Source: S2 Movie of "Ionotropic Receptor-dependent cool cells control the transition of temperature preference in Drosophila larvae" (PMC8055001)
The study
The authors ask how temperature-sensing neurons contribute to where Drosophila larvae of different ages settle on a thermal gradient, using behaviour, genetics, antibody staining and calcium imaging.

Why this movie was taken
To record the activity of the neurons labelled by Ir21a-Gal4, three in each dorsal organ ganglion at the larval anterior, while temperature is changed. They express the calcium sensor GCaMP6m (Ir21a-Gal4;UAS-GCaMP6m; green, brighter when calcium rises). Intact larvae were immobilised between slide and coverslip and imaged as z-stacks with a 25x water objective. Two ages are shown, 72 hr and 120 hr after egg laying (AEL); the file opens with a 72 hr title card, and the 120 hr part presumably follows. Printed on the image are a clock (bottom left, apparently min:s:ms) and the temperature (bottom right). The described protocol is about 26°C for 30 s, then three cycles of cooling to about 14°C and rewarming, 30 s each way. No scale bar is visible in the frames seen.

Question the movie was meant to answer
Does calcium in these neurons change with temperature, in what way, and how do the two ages compare?

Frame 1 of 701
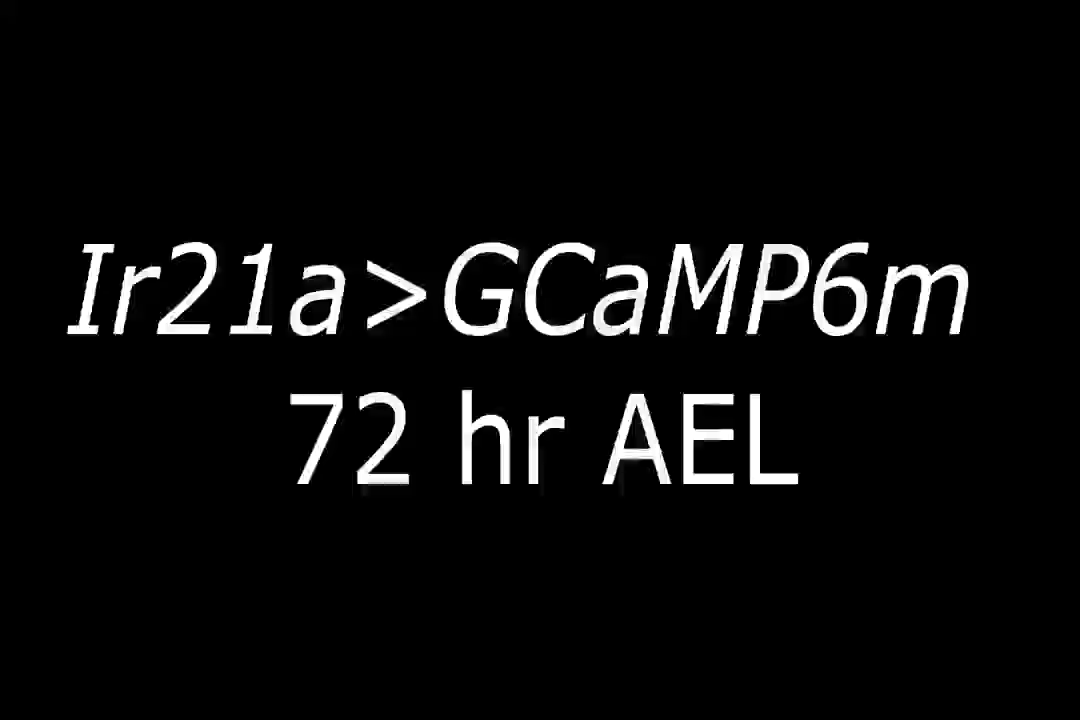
The Ir21a-Gal4 neurons sit three to a side in the dorsal organ ganglia, the paired sensory ganglia at the larval head tip, where they can sample external temperature and send axons to the brain. In earlier work on larvae, the dorsal organ cool cells were excited by cooling and quieted by warming, and this response needed the ionotropic receptors Ir21a, Ir25a and Ir93a. In the simplest view, cooling promotes a depolarising current through these receptors, voltage-gated channels add calcium entry, and rewarming lets pumps and exchangers clear it. Such signals help a larva steer away from cold.

GCaMP6m reports that calcium, which is a slower proxy for firing. Three cycles between about 26 and 14°C will test whether the response follows temperature, repeats without fading, and depends on the level or the direction of change. Comparing 72 hr with 120 hr larvae, roughly early versus late third instar, asks whether the sensory cells themselves change as the animal nears pupariation or whether any shift in preference arises elsewhere, for example downstream.

The neurons' state is still unknown: this frame is only the title card naming the genotype and the 72 hr age, with no cells, clock or temperature, so resting calcium cannot yet be judged.

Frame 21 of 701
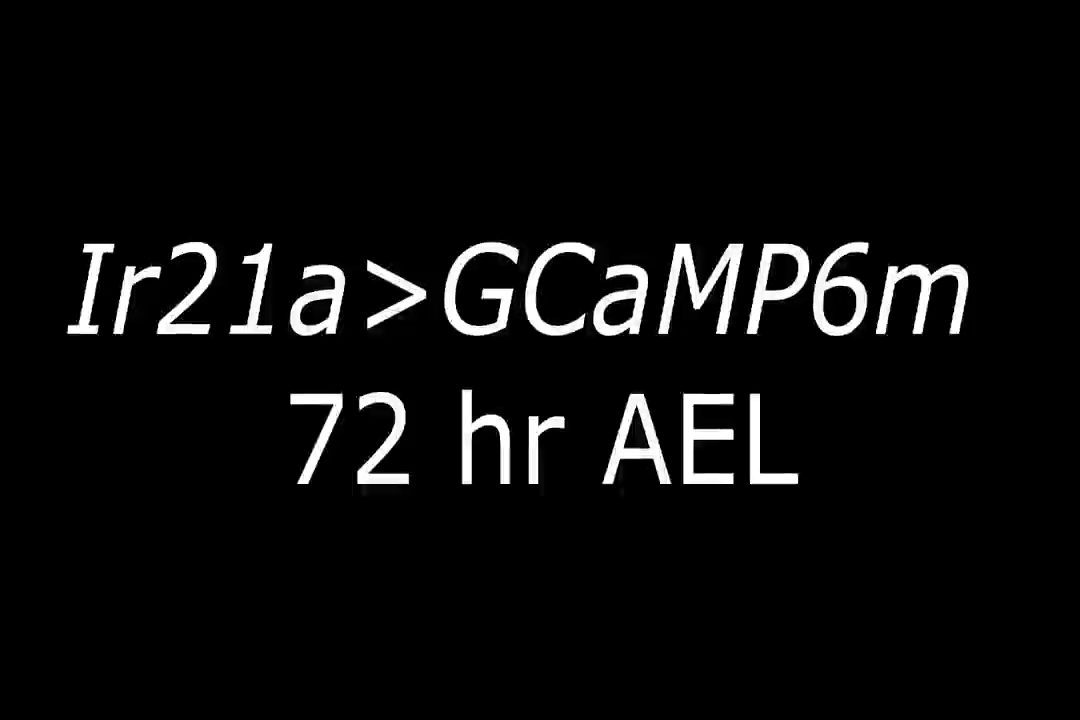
The Ir21a-Gal4 neurons have not been shown yet: the 72 hr title card still fills the view, so this interval says nothing about their calcium, and the thermal protocol has not visibly begun.

The first images of the cells, expected near 26°C, will matter as a baseline. If these neurons are cool-activated, as earlier work suggests, warmth should leave them with low but probably not zero calcium, since many thermosensory neurons fire tonically and can be driven down as well as up. Resting GCaMP6m brightness also depends on how strongly each cell expresses the sensor, which could differ between 72 hr and 120 hr larvae. Each neuron's change from its own warm baseline will therefore be a fairer guide to its response than its absolute brightness.

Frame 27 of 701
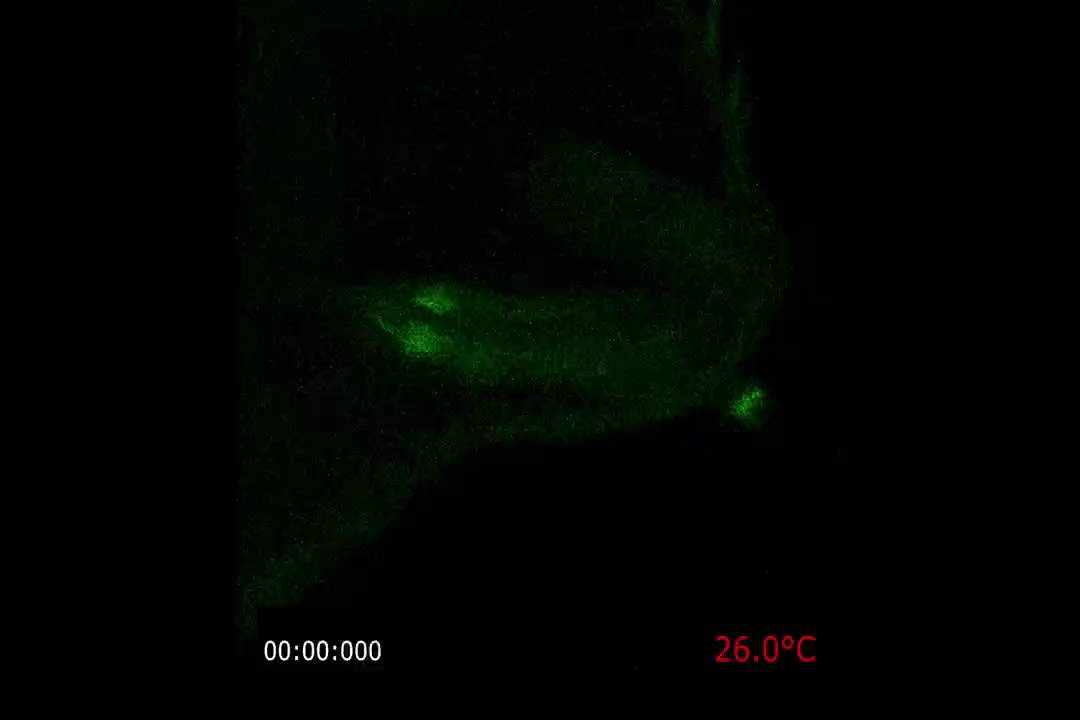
At the start of the protocol, at 26.0°C and clock zero, the Ir21a-Gal4 neurons of the 72 hr larva hold a weak but detectable GCaMP6m signal. Two patches lying close together behind the head tip are probably cell bodies in one dorsal organ ganglion. The third neuron may be overlapped or too dim to separate, and the other ganglion is not evident. A faint process at their rear could be the start of an axon heading for the brain.

This dim signal fits low resting calcium in the warmth, but one time point cannot separate tonic activity from the sensor's basal fluorescence.

A separate bright spot sits at the very tip of the head. It could be an external sense organ whose cuticle autofluoresces, or labelled sensory endings. Cooling should help: a calcium signal would change with temperature, while autofluorescence should stay nearly constant. The surrounding faint tissue glow offers a similar reference.

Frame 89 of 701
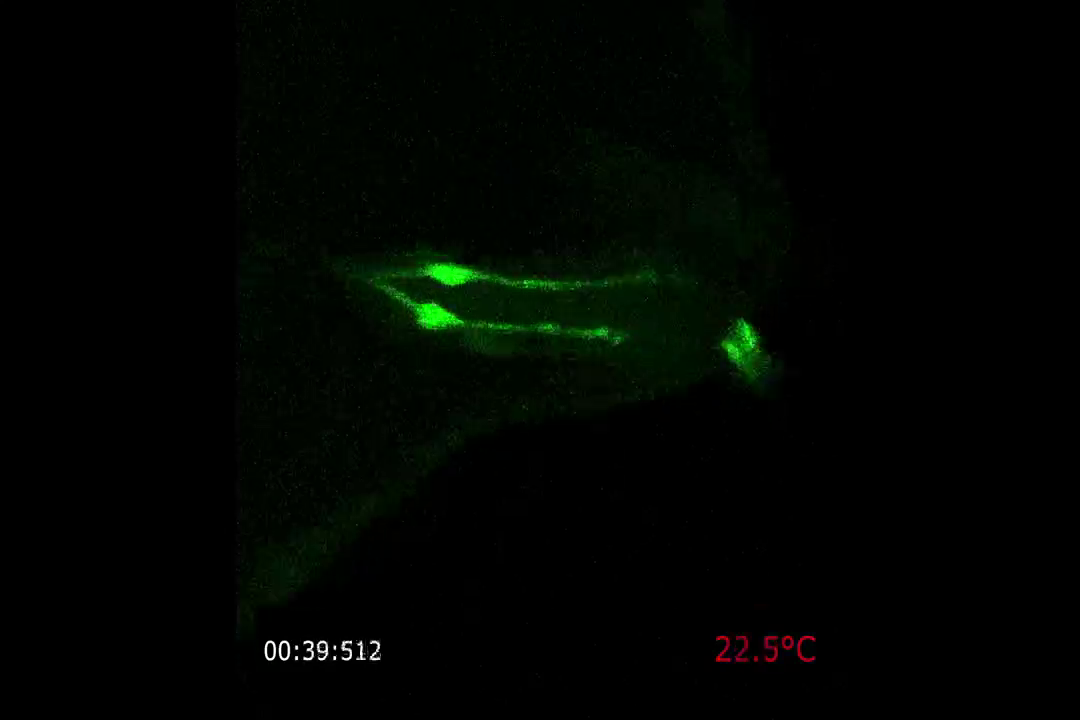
Cooling excites the Ir21a-Gal4 neurons almost at once. GCaMP6m is dim, and sinks slightly, during the 26.0°C hold; it begins to climb by 32.0 s at 25.5°C, and two cell bodies are bright by 34.2 s at 24.5°C. A drop of about 1.5°C is therefore enough, far from the cold end of the cycle. So early a response fits cells tuned to the change itself, though level and rate cannot yet be separated; in earlier work these cells responded to far gentler cooling [PMC10641456].

Both cell bodies light up, along with a process from each toward the head tip, probably its sensory dendrite, and thinner axon-like processes that converge behind, as expected of neighbours in one ganglion. Depolarisation through the Ir receptors, amplified by voltage-gated channels, probably explains calcium rising throughout the cell. The surrounding tissue does not brighten, so focus alone is unlikely.

The tip spot brightens too, but already at 29.4 s, while the temperature is still 26.0°C and the cells are dim. It therefore does not simply follow their calcium; cuticular autofluorescence coming into focus is more likely.

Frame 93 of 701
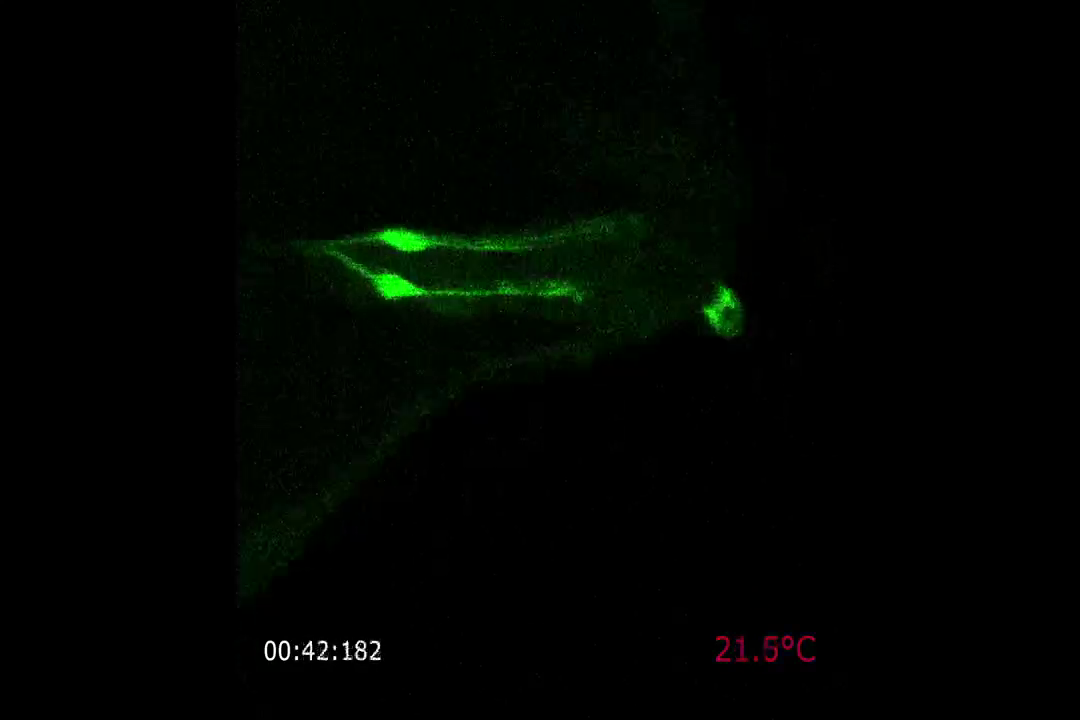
The Ir21a-Gal4 neurons stay strongly excited as cooling continues to 21.5°C. GCaMP6m remains high in both cell bodies and their processes, so calcium is being sustained rather than falling back after the first jump. Continued cation entry through the Ir receptors plus voltage-gated calcium entry is probably balancing or outpacing removal. The cell bodies look close to display saturation, so a plateau cannot be separated from a further slow rise, and because temperature is still falling, neither can a response to level from one to rate.

The larva also shifts its head between about 40.6 and 42.2 s, probably by muscle contraction under the coverslip. The neurons move back together with their forward processes, whose length hardly changes, while the tip structure moves back less and now looks ring-like. That loose coupling weakens my earlier suggestion that it contains these cells' sensory endings; a cuticular rim or another sense organ is at least as likely.

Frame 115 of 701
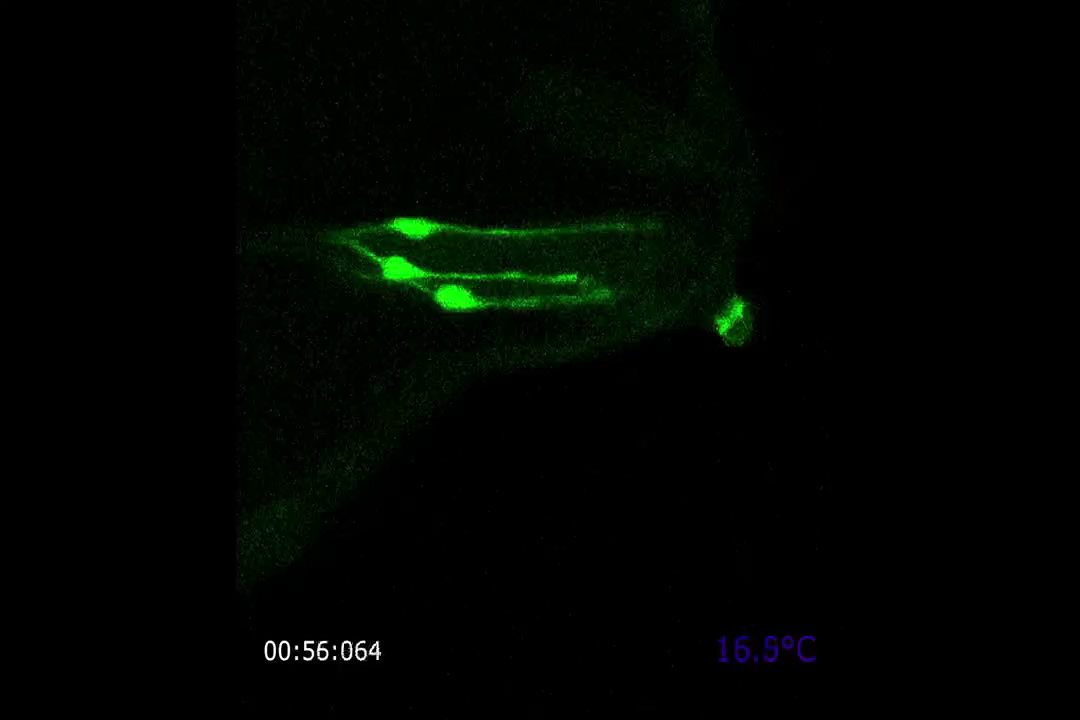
A third Ir21a-Gal4 neuron joins the cooling response, about 12 s and 4.5°C after its two neighbours. It is only a faint patch beside them at 20.5°C (44.9 s), lights up with its forward process at 20.0°C (45.9 s), and matches the others by 48.6 s. Its cell body lies nearest the head tip and its dendrite is the shortest, so it is probably the B-type cool cell: in earlier work each ganglion held two quick A-type cells and one most anterior, short-dendrite B-type cell that was activated at colder temperatures and more slowly [PMC11459462]. Its neighbours stay sharp and the surrounding tissue barely brightens, so a real calcium rise is likely. Recruiting cells in turn would let the group report a wider range of cold than one cell.

All three forward processes run in parallel and the rear processes converge, which supports one shared ganglion.

The first two cells remain near saturation down to 16.5°C. Calcium has not visibly adapted, but a longer cold hold is needed to separate level from rate.

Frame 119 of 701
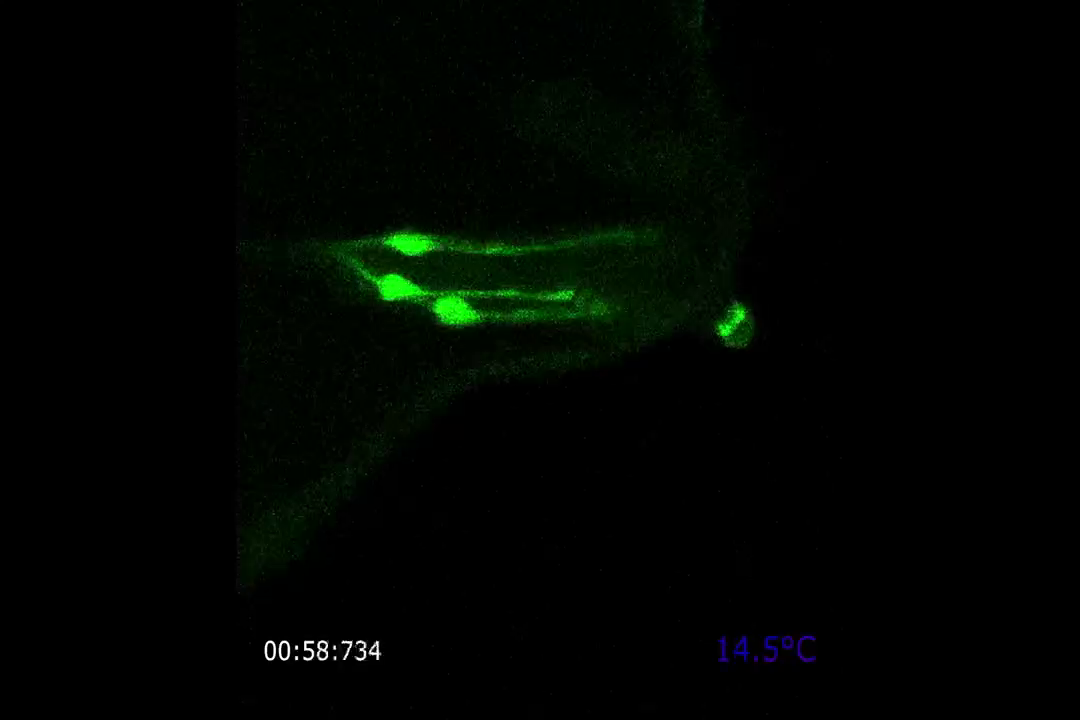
The Ir21a-Gal4 neurons stay strongly excited as the larva nears the cold end of the first cycle. All three cell bodies keep their GCaMP6m signal near display saturation between 16.5 and 14.5°C, so cold this deep does not visibly silence them. Continued entry through the Ir receptors and voltage-gated channels probably still matches removal, and the cold itself may slow the calcium pumps and help hold the level up. Saturation could still hide a modest rise or fall.

The ganglion shifts sideways and the cell bodies crowd slightly as the head tissue deforms, probably through a small muscle contraction. The forward processes look a little fainter and blurrier, most likely a focus change, since the cell bodies do not dim. The tip structure hardly follows, further weakening the idea that it holds these cells' endings.

Rewarming is the next test: a rate-sensitive signal should fall soon after the reversal, a level-sensitive one only as warmth returns, although slow clearance could blur the difference.

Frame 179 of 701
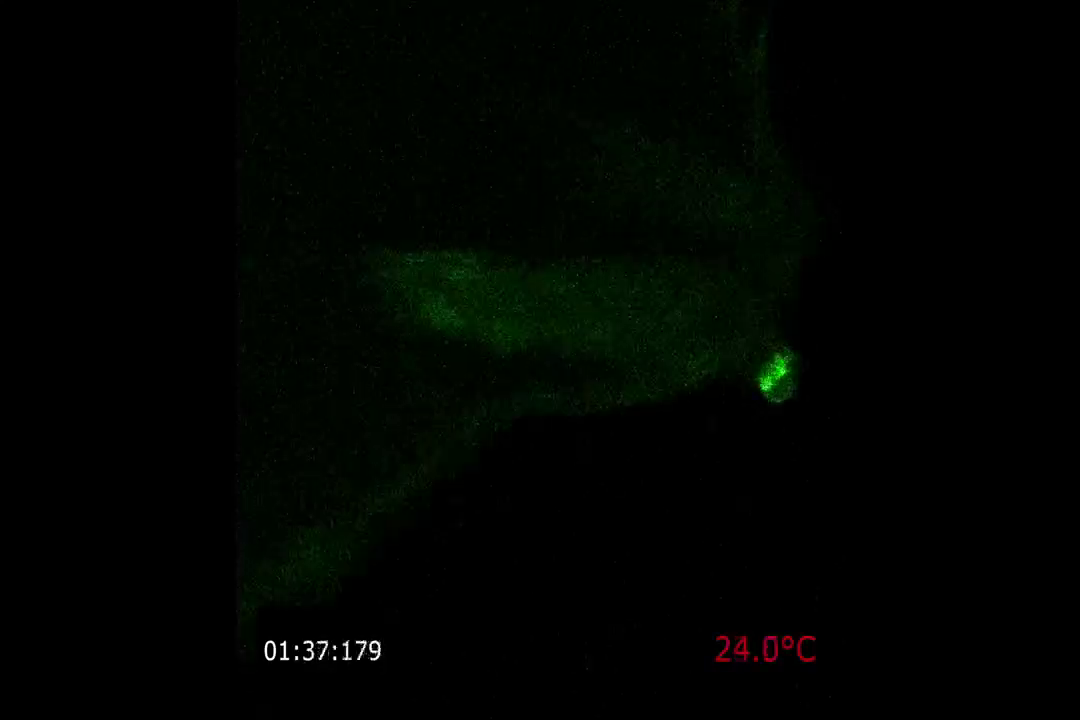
Rewarming switches the Ir21a-Gal4 neurons off. All three cell bodies remain bright at 15.5°C (65 s), begin to dim by 16.5 to 17.5°C, have lost most of their GCaMP6m signal by 19.5°C (75 s), and are back at their starting brightness by about 21°C (78 s). They then keep dimming to 25°C, below the level seen during the first 26°C hold. The tissue around the cells does not dim with them. The Ir current has probably shut down, letting pumps and exchangers clear calcium, and warming may push activity below its resting rate, though softer focus or bleaching could deepen that last dip.

At 21°C the first two cells were near saturation during cooling but are dim during warming. Slow calcium clearance, or tissue lagging the thermometer, would give the opposite difference, so direction of change, or adaptation gained in the cold, matters as well as level.

The fall to 24.0°C begins the second cooling but has not yet evoked a response. In the first cycle two cells were already bright at 24.0°C, so these cells have probably not yet recovered from the cold or from the warming just ended. The tip structure brightens before the temperature turns, while the neurons stay dim, so it is unlikely to hold their endings.

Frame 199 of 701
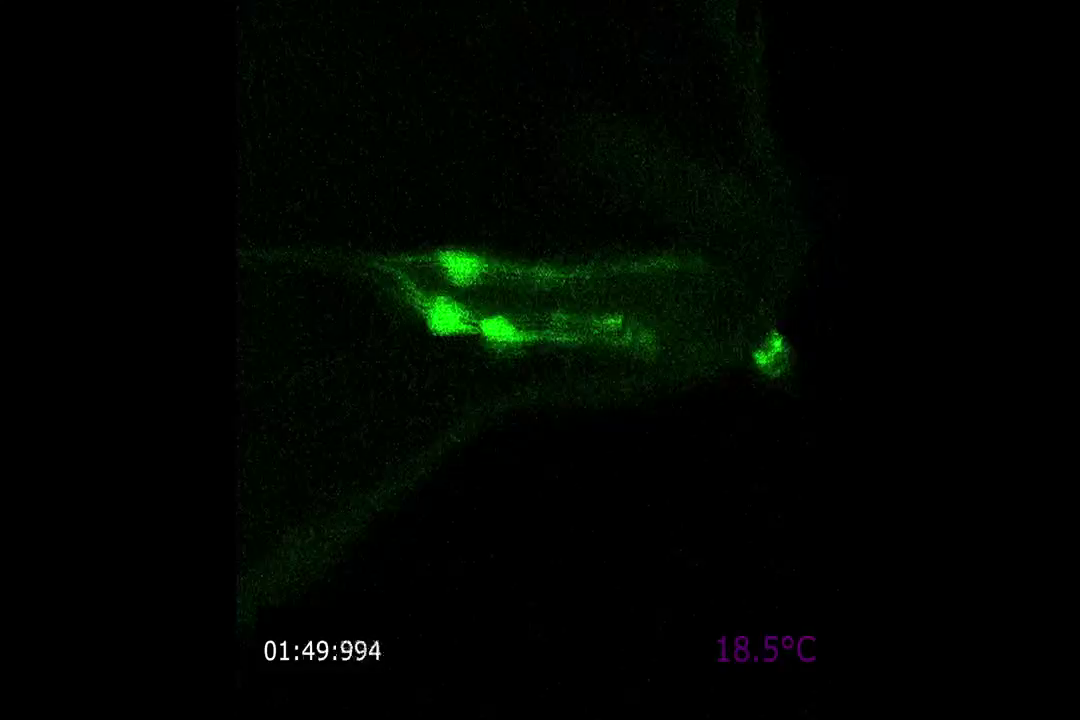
The second cooling re-excites the Ir21a-Gal4 neurons, so the first response was no one-off, but it starts later and colder. GCaMP6m stays dim at 23.5°C; one cell brightens by 22.5°C (99.8 s) while its neighbour has barely begun, and both are strong by 22.0°C (102 s), where they were dim during rewarming. That is about 8 s after the temperature peaks, against 1 to 3 s in cycle one. The first cooling followed a 30 s warm hold, whereas this one follows rewarming directly, so incomplete recovery from adaptation or from warming is the likely cause. The response still reaches near-saturation, which could hide a smaller peak.

The third neuron, the probable B-type cell, again lags: faint at 21.0°C and bright by 20.0°C (106 s), though blurred at first. This is the temperature at which it joined in cycle one, even though its neighbours now start about 2°C colder, so their lag has shrunk. That favours a colder activation temperature over a fixed delay. The picture refreshes only every 2 to 3 s, leaving onset temperatures uncertain by about 1°C.

The converged axons now trail rearward, probably toward the brain. The tip structure does not follow the neurons' rise.

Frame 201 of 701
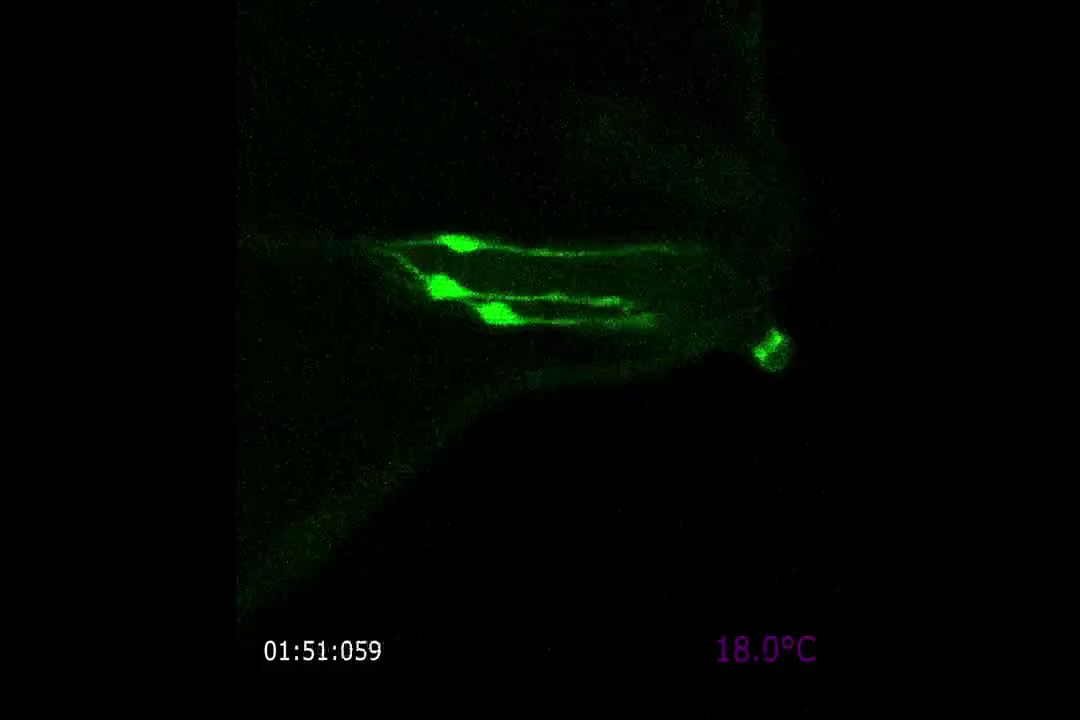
The Ir21a-Gal4 neurons stay fully excited as cooling goes on from 18.5 to 18.0°C. GCaMP6m remains near saturation in all three cell bodies, so calcium entry is still keeping up with removal, and a further rise would be hidden.

The main event is mechanical: within about a second the ganglion swings sideways with the nearby body edge, and the spacing between the cells changes, probably because a muscle contraction deforms the head. The forward processes become crisp at the same moment, so their sharper signal reflects refocusing or less motion blur rather than new calcium. This is a reminder that focus could sharpen or soften the third neuron's apparent onset.

In this clearer view, two forward processes look thicker at their ends. These are probably the dendritic bulbs, the swollen endings where earlier work found the co-receptors Ir25a and Ir93a concentrated [PMC4851551, PMC5052030] and recorded cool-evoked voltage changes [PMC5052030]. They lie well short of the tip structure, which barely moves, further evidence that it does not house them.

